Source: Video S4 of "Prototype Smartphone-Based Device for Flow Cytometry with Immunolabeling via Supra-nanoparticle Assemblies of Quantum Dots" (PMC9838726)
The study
The authors build a 3D-printed flow cytometer around a smartphone camera (Samsung Galaxy S8) and test it on fixed human cancer cell lines labelled with antibody-coated clusters of quantum dots.

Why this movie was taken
It is from the test with two cell types mixed in one suspension. SK-BR3 breast cancer cells are targeted with green-emitting QD540 assemblies carrying anti-HER2; MDA-MB-231 breast cancer cells with red-emitting QD650 assemblies carrying anti-MUC1. The suspension is pumped (usually 10 µL/min) through a straight channel about 3 mm wide and 100 µm high, lit by a 405 nm laser and viewed through a 450 nm long-pass filter. Single colour view, recorded at 30 frames per second; clip of about 20 s. The full camera field is about 5.4 × 3.0 mm; whether this clip is cropped, and the cell proportions used, are not stated. No scale bar or clock. The paper does not identify the blue features.

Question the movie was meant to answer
Can individual objects be followed in the flow, and can their colours be told apart?

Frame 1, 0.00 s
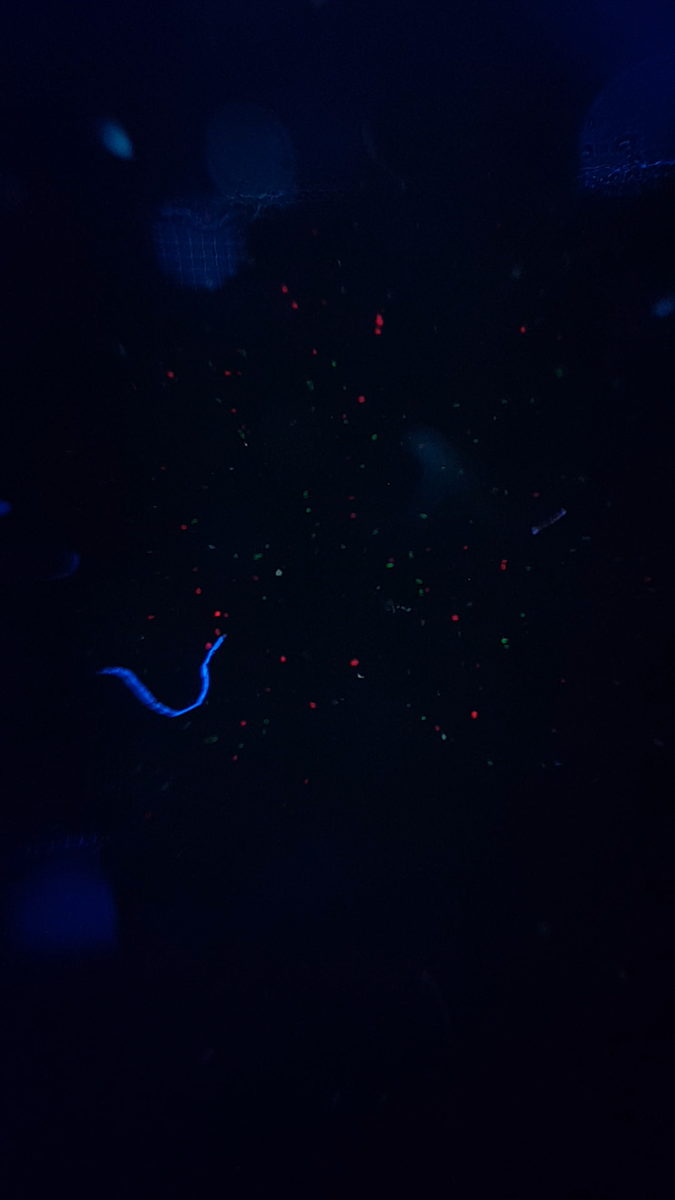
This is a suspension of two fixed breast cancer cell lines, sorted by the proteins on their surfaces. SK-BR3 cells carry HER2, which other work shows is amplified in this line, and are targeted by anti-HER2 QD540 assemblies. MDA-MB-231 cells are targeted through the membrane mucin MUC1 with QD650 assemblies. Each assembly packs many quantum dots, so antibody binding can give a cell enough signal for a phone camera, and one 405 nm laser excites both labels. Fixed cells cannot crawl or respond, so any travel should come from the flow, which at 10 µL/min would average about 0.6 mm/s, faster at mid-depth than near the walls. The test is whether each cell keeps a readable identity as it moves.

In this frame, both labels are already present and intermixed: scattered compact objects emit mainly as QD650 or QD540. The QD650 objects are generally brighter, but that alone does not rank MUC1 above HER2, since dots and camera response differ. Some QD650 objects touch, probably as doublets or small clumps, and a few pale objects fit neither label clearly. The long, bright strand is far larger than a cell and is probably an autofluorescent fibre. One frame cannot establish motion.

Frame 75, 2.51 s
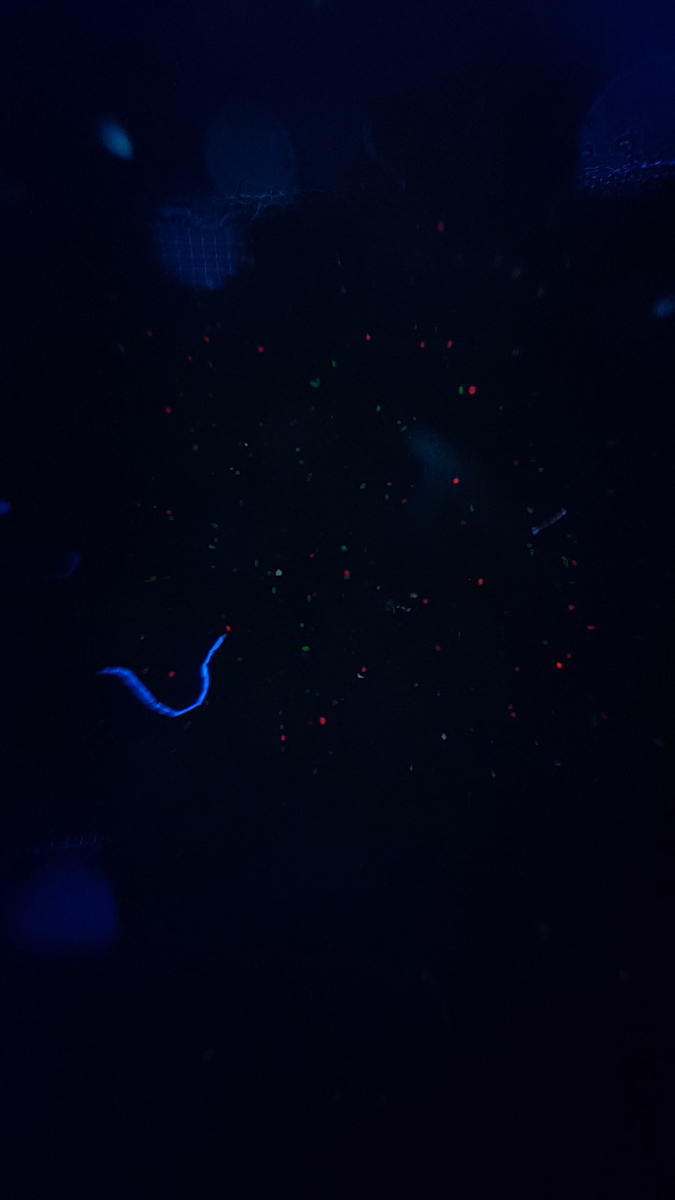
The pumped fluid carries both labelled populations along the channel: QD650 and QD540 objects all travel the same way, toward the fibre's side of the view, and the clearest ones keep their label. If the clip shows the full field, most move near 0.3 mm/s, about half the expected mean, while a few of each label reach about 0.7 mm/s. Slower cells probably ride nearer the walls, where laminar flow drags; sedimentation could put them there.

Cells also change speed together, surging by about a third near 1.5 s and falling about a sixth below average near 1.9 s. Syringe pumps can pulse at low flow rates (PMC7231304), though uneven video timing would look the same.

One QD650 object gains on a QD540 object and ends almost beside it, so the two arrived separately. This revises the earlier note: the brightest QD650 clump separated into objects moving at different speeds, so at least part of it was overlap. The brightest pale objects stay put with the fibre and are probably stuck debris or adherent cells, but some fainter pale ones drift with the flow. Tracking can separate flowing cells from fixed background, which colour alone cannot.

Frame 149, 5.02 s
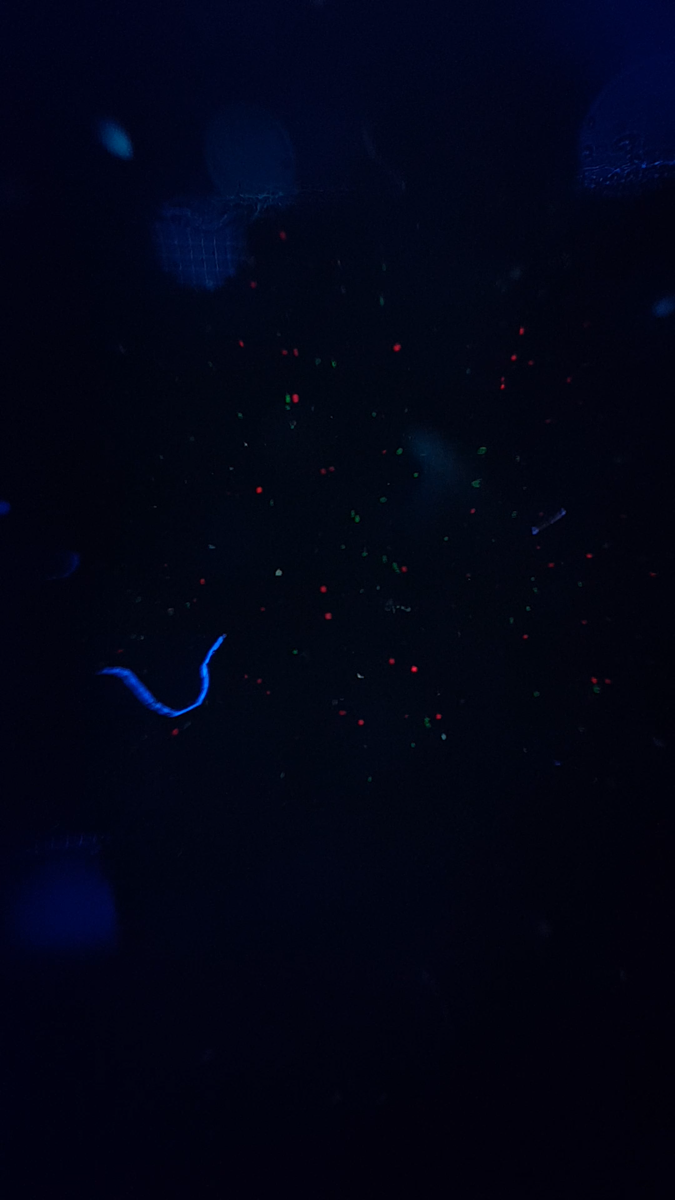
The flow carries each cell at its own characteristic speed while it keeps its label. If this is the full field, one bright QD650 object averages about 0.35 mm/s, and others hold about 0.26 or 0.43 mm/s. An elongated QD650 object is much faster: it crosses at about 0.83 mm/s, near the maximum expected at mid-depth, and overtakes slower cells. All cells share speed swings of about a tenth, far too small to produce these lasting differences, so depth probably sets each cell's speed and pump pulsing or uneven video timing adds a common ripple.

One QD650 object passes over the fixed pale cluster without slowing, so the two probably lie at different depths. Elsewhere another moves from beside a brighter cell to ahead of it.

The QD650 object that was gaining on a QD540 object stops gaining: the two travel roughly 0.8 mm together at about 0.31 mm/s. The QD540 object always leads, the gap varies between roughly 25 and 55 µm, and the QD650 object tumbles while the pair does not turn as one body. That argues against a rigid doublet and favours shared depth or hydrodynamic coupling, though a loose link cannot be excluded. Newly arrived labelled cells replace those carried downstream.

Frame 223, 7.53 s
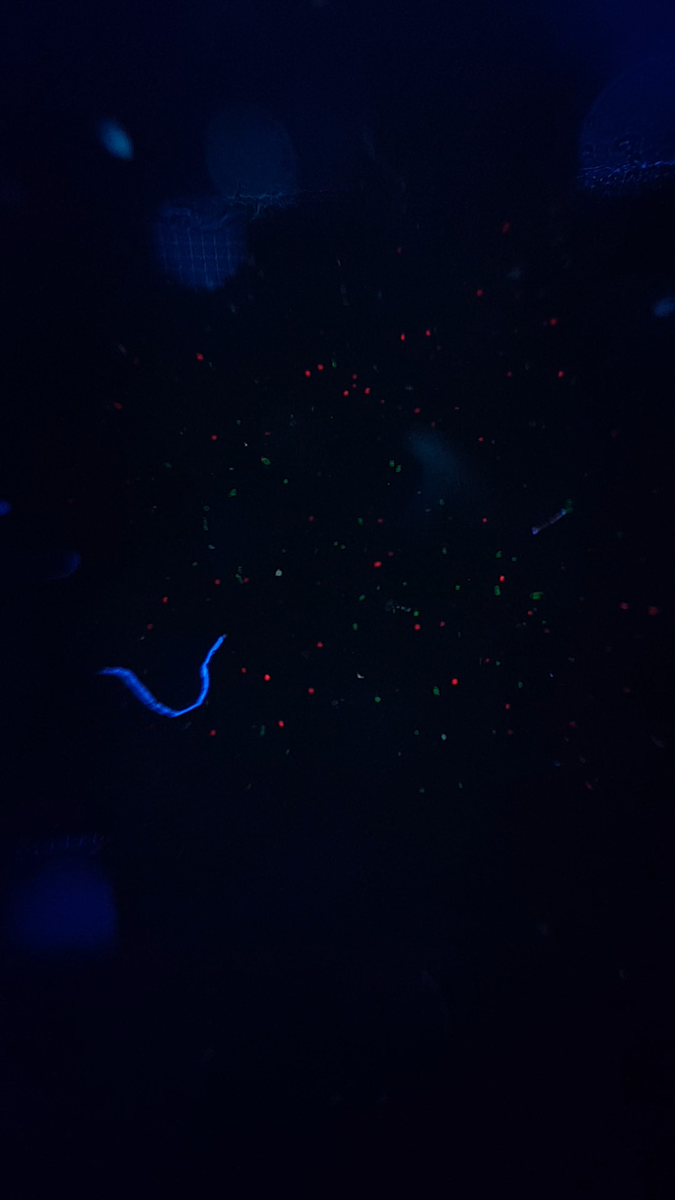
Flow keeps carrying both populations past the phone, and speed does not follow the label. If this is the full field, two QD540 objects cover about 0.39 and 0.44 mm/s, while many bright QD650 objects run at 0.27-0.32 mm/s and a dimmer one at about 0.6 mm/s. Depth in the channel therefore explains the spread better than cell type does. All cells also share a brief rise of about a sixth near 6.4 s and a fall of about a tenth by 6.9 s, so the common ripple in speed continues.

That fast QD650 object catches a slower QD650-QD540 group beside the small fixed pale particle, merges with it for a moment, then emerges ahead. Such a coincidence could be scored as one mixed cell in a single frame; tracking separates them.

The QD540-QD650 pair seen earlier stays together, its gap varying only between roughly 35 and 45 µm, until it dims near the edge of the lit area. This still doesn't prove binding: two QD650 cells roughly 0.1 mm apart, too far to touch, also keep pace, probably because they share a depth.

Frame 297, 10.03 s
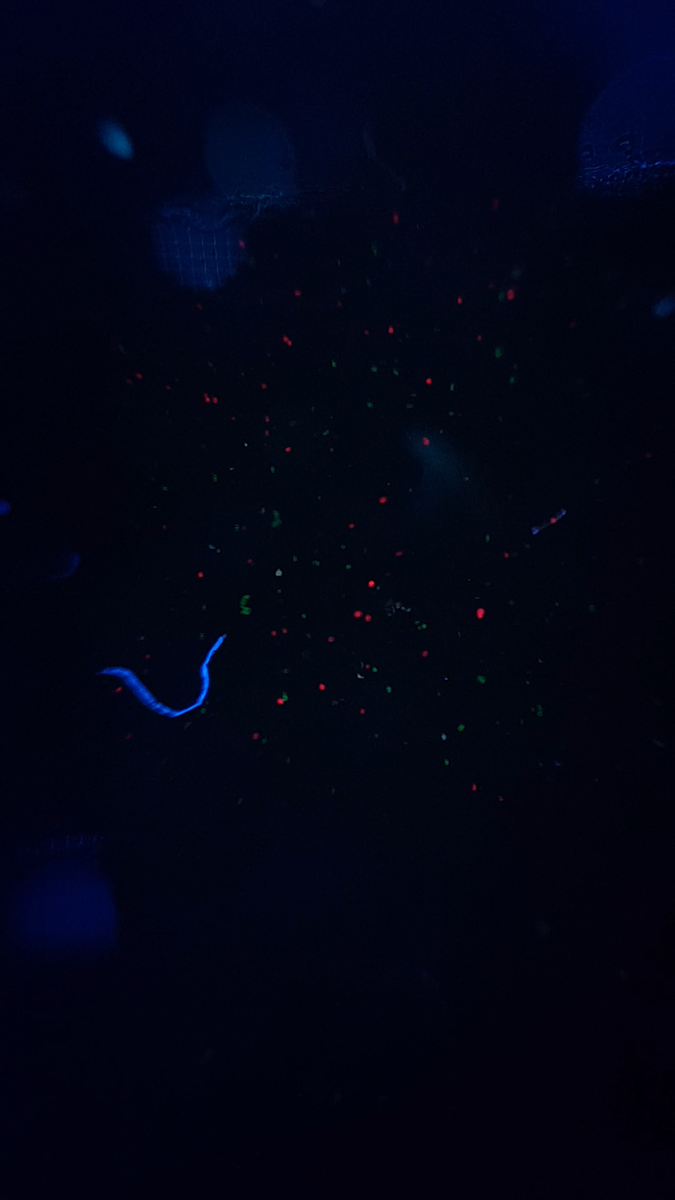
Cells in the flow can do more than pass one another: a faster QD540 group catches a slower one and the two then travel on together. If this is the full field, they start at about 0.55 and 0.3 mm/s, then share roughly 0.5 mm/s for some 0.8 mm as a curved, turning cluster. Contact at a shared depth would explain this, whether by sticking or only temporary hydrodynamic coupling. Multivalent antibody assemblies could bridge cells, but that is a guess. This qualifies the earlier view that every object keeps its own speed.

By contrast, a QD650 object at about 0.45 mm/s overlaps a slower one near 0.29 mm/s by the fixed pale cluster, then emerges ahead, as expected for cells at different depths. Another fast QD650 object now lies almost against a slower QD540 object, so that mixed-looking pair is so far only a coincidence. A large QD650 object brightens as it travels inward, probably through stronger illumination rather than more label.

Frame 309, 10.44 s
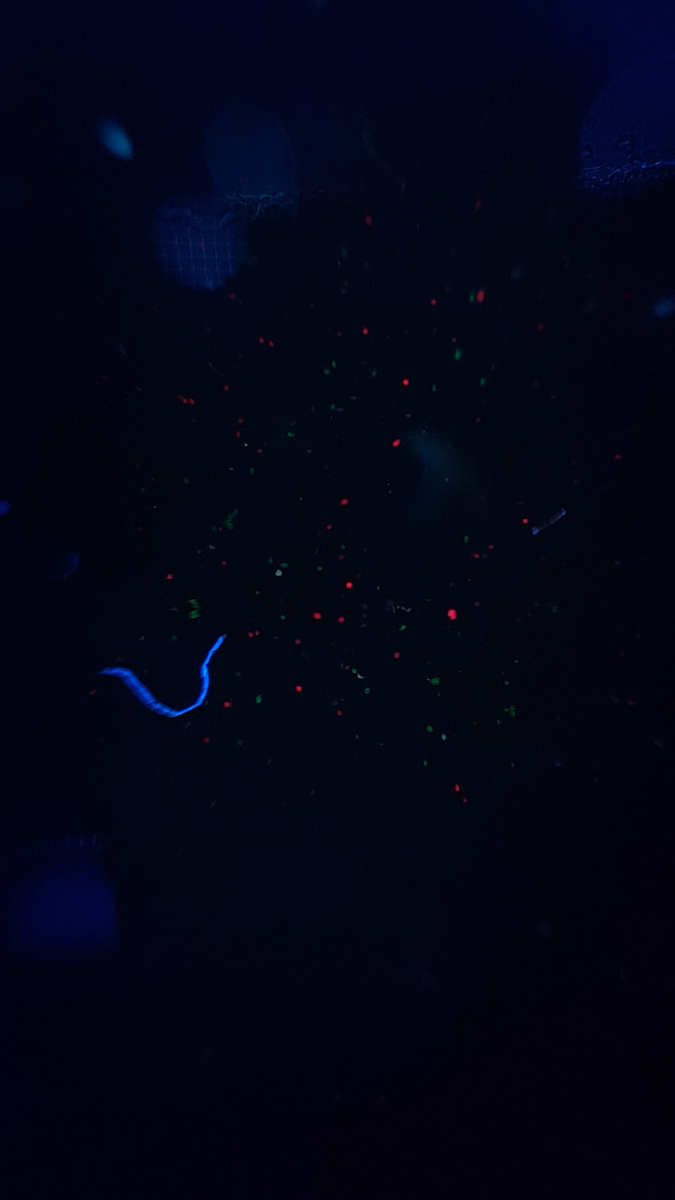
Shear now resolves the mixed-looking pair as two separate cells or clumps: the QD650 object pulls clear of the QD540 object within 0.41 s. If this is the full field, they move at about 0.59 and 0.29 mm/s and end roughly 0.14 mm apart. Their apparent contact was therefore a passing overlap, most likely between objects at different depths, and each emerges with its own label. The two QD650 objects that had just overlapped near the fixed pale cluster also continue to separate.

The QD540 cluster, by contrast, still moves as one body at about 0.55 mm/s while its outline changes slightly. This supports lasting contact, though not necessarily adhesion.

An elongated QD650 object crossing the fixed diffuse patch swings its long axis as it advances at about 0.32 mm/s. It is probably a doublet or irregular clump tumbling because fluid on its two sides moves at different speeds. Such rotation can change apparent size and shape without any biological change.

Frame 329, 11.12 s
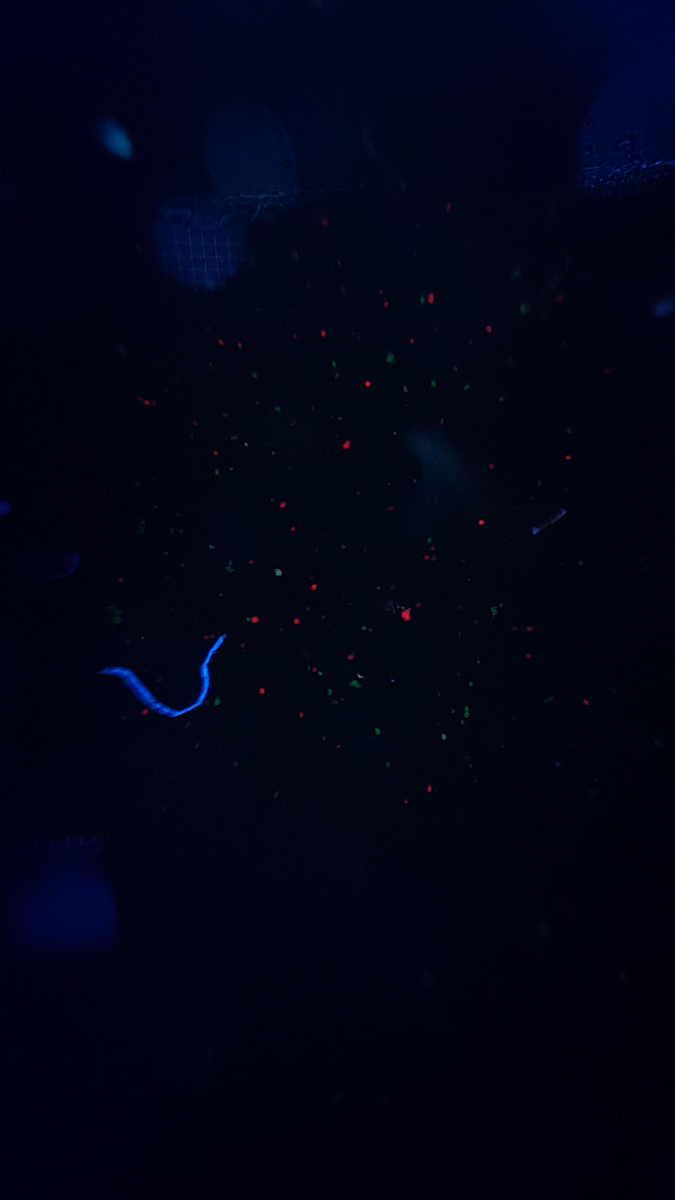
Laminar flow keeps sorting the labelled objects by speed, further supporting the earlier call of a passing overlap. The separated QD650 and QD540 objects still move at about 0.54 and 0.28 mm/s if this is the full field, and their gap has more than doubled to roughly 0.3 mm. The faster one crosses the fibre without visibly stopping, so the fibre probably lies at another depth or outside the channel.

The largest QD650 object advances evenly at about 0.30 mm/s until it overlaps a fixed pale chain. It has not slowed, so nothing yet indicates that it is catching there. A QD540 object at about 0.52 mm/s has likewise just reached another fixed pale cluster.

By contrast, a QD540–QD650 pair near the lit area's edge travels at about 0.32 mm/s with an unchanged gap. It could be a mixed doublet or two cells at one depth; 0.68 s cannot decide. The QD540 cluster still moves as one body, but dims as it nears the edge, probably from weaker illumination rather than label loss.

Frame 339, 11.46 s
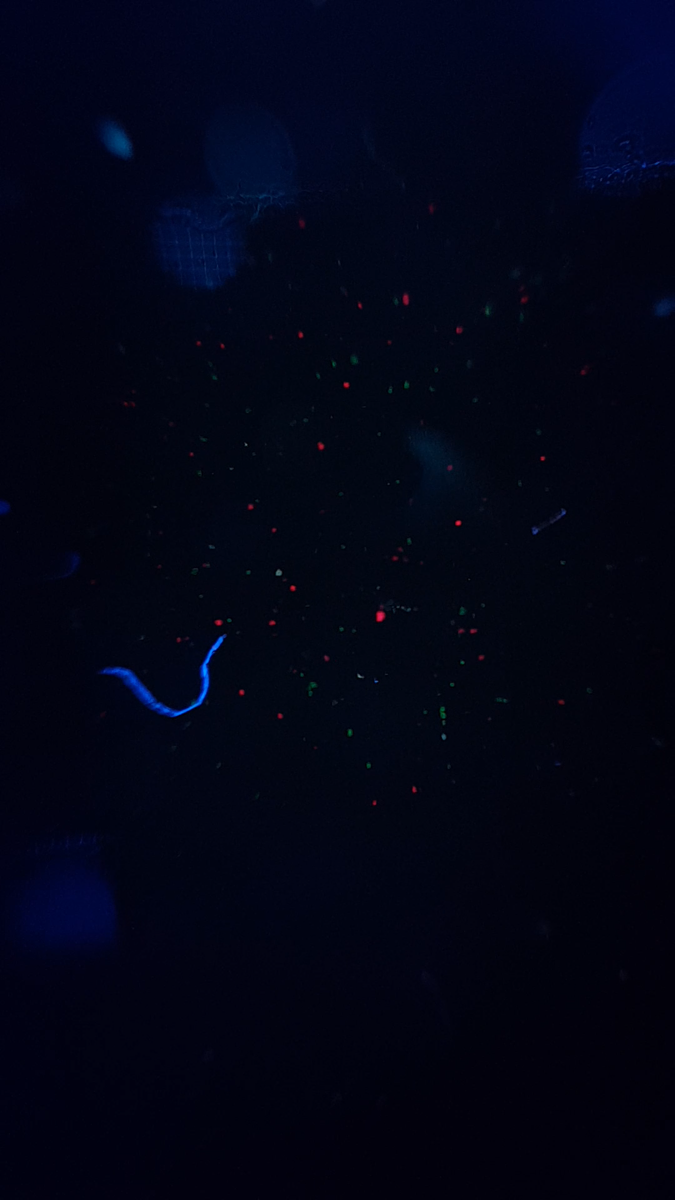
The flow carries the largest QD650 object clear of the fixed pale chain without delay, settling the question left open in the last note: it was not caught. If this is the full field, it keeps about 0.33 mm/s, so the two probably lie at different depths. The QD540 object that had reached the other pale cluster also emerges, at about 0.57 mm/s, leaving the cluster behind. It now lies almost against a slower QD540 object, which could be another passing overlap or the start of contact.

Both labels still span the speed range: one QD650 object moves at about 0.54 mm/s into the diffuse patch while neighbours hold near 0.3 mm/s. The mixed pair near the lit area's edge keeps its gap at about 0.33 mm/s. Its centres are roughly 40 µm apart, which is wide for two single cells touching, so shared depth now seems likelier than a simple doublet, though clumps could still be joined.

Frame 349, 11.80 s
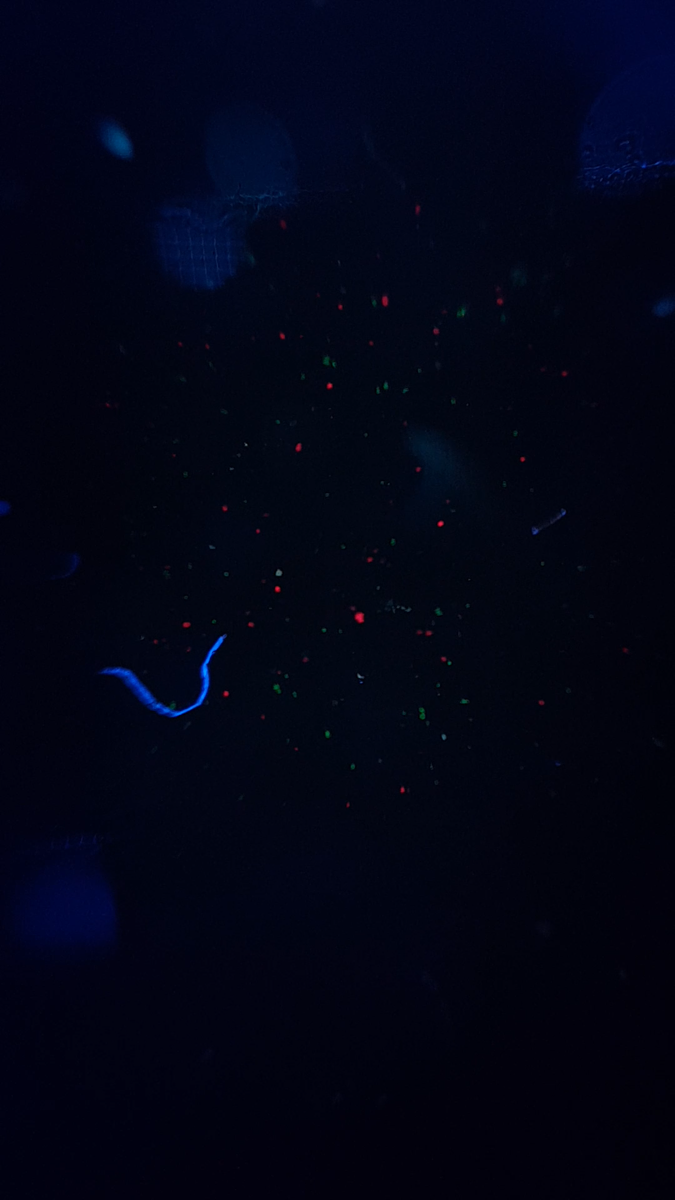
Shear separates the two QD540 objects left almost touching in the last note, so that meeting was probably another passing overlap. If this is the full field, the brighter one moves on at about 0.46 mm/s while the other makes about 0.19 mm/s, opening a gap of roughly 80 µm. Contact alone does not hold these cells together.

Tracked objects of both labels are also slower than in the preceding interval: the largest QD650 object drops from about 0.33 to 0.28 mm/s, the QD650 object in the diffuse patch from about 0.54 to 0.42, and the faster QD540 object from 0.57. Across the field, speeds sit about a tenth below each cell's own average, fast and slow alike. That points to one of the longer dips in the pumped flow, although uneven video timing could mimic it. Depth probably sets each cell's relative speed, while the pump shifts all speeds together. Within this interval, the clearest objects advance evenly.

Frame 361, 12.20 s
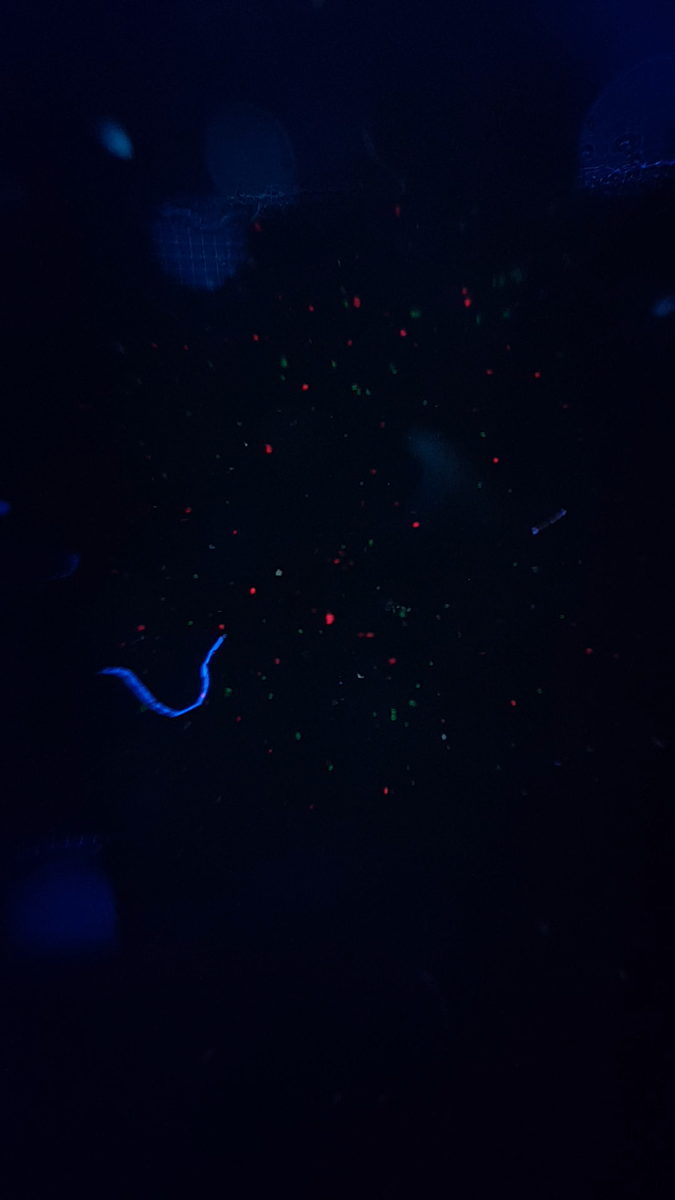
The cells regain speed together, ending the dip in the last note: all swing from about a tenth below to a tenth above their averages. If this is the full field, the largest QD650 object returns to about 0.34 mm/s and the one leaving the diffuse patch to about 0.50.

The flow also carries a close QD650 pair at about 0.65 mm/s, among the faster objects so far and about twice as fast as the largest one it is gaining on. The pair probably rides well away from the walls, where laminar flow is faster. Its centres stay roughly 40-45 µm apart, but the two entered about 85 µm apart and closed up, so they came together as separate objects.

Elsewhere, three QD540 objects bunch up: one at about 0.34 mm/s slips past the slow leader, near 0.26, while a third closes at about 0.42. This may be depth-driven crowding rather than adhesion. Another QD540 object reaches the fixed pale chain at about 0.4 mm/s, and two QD650 objects reach the fibre; whether these pass freely remains open.

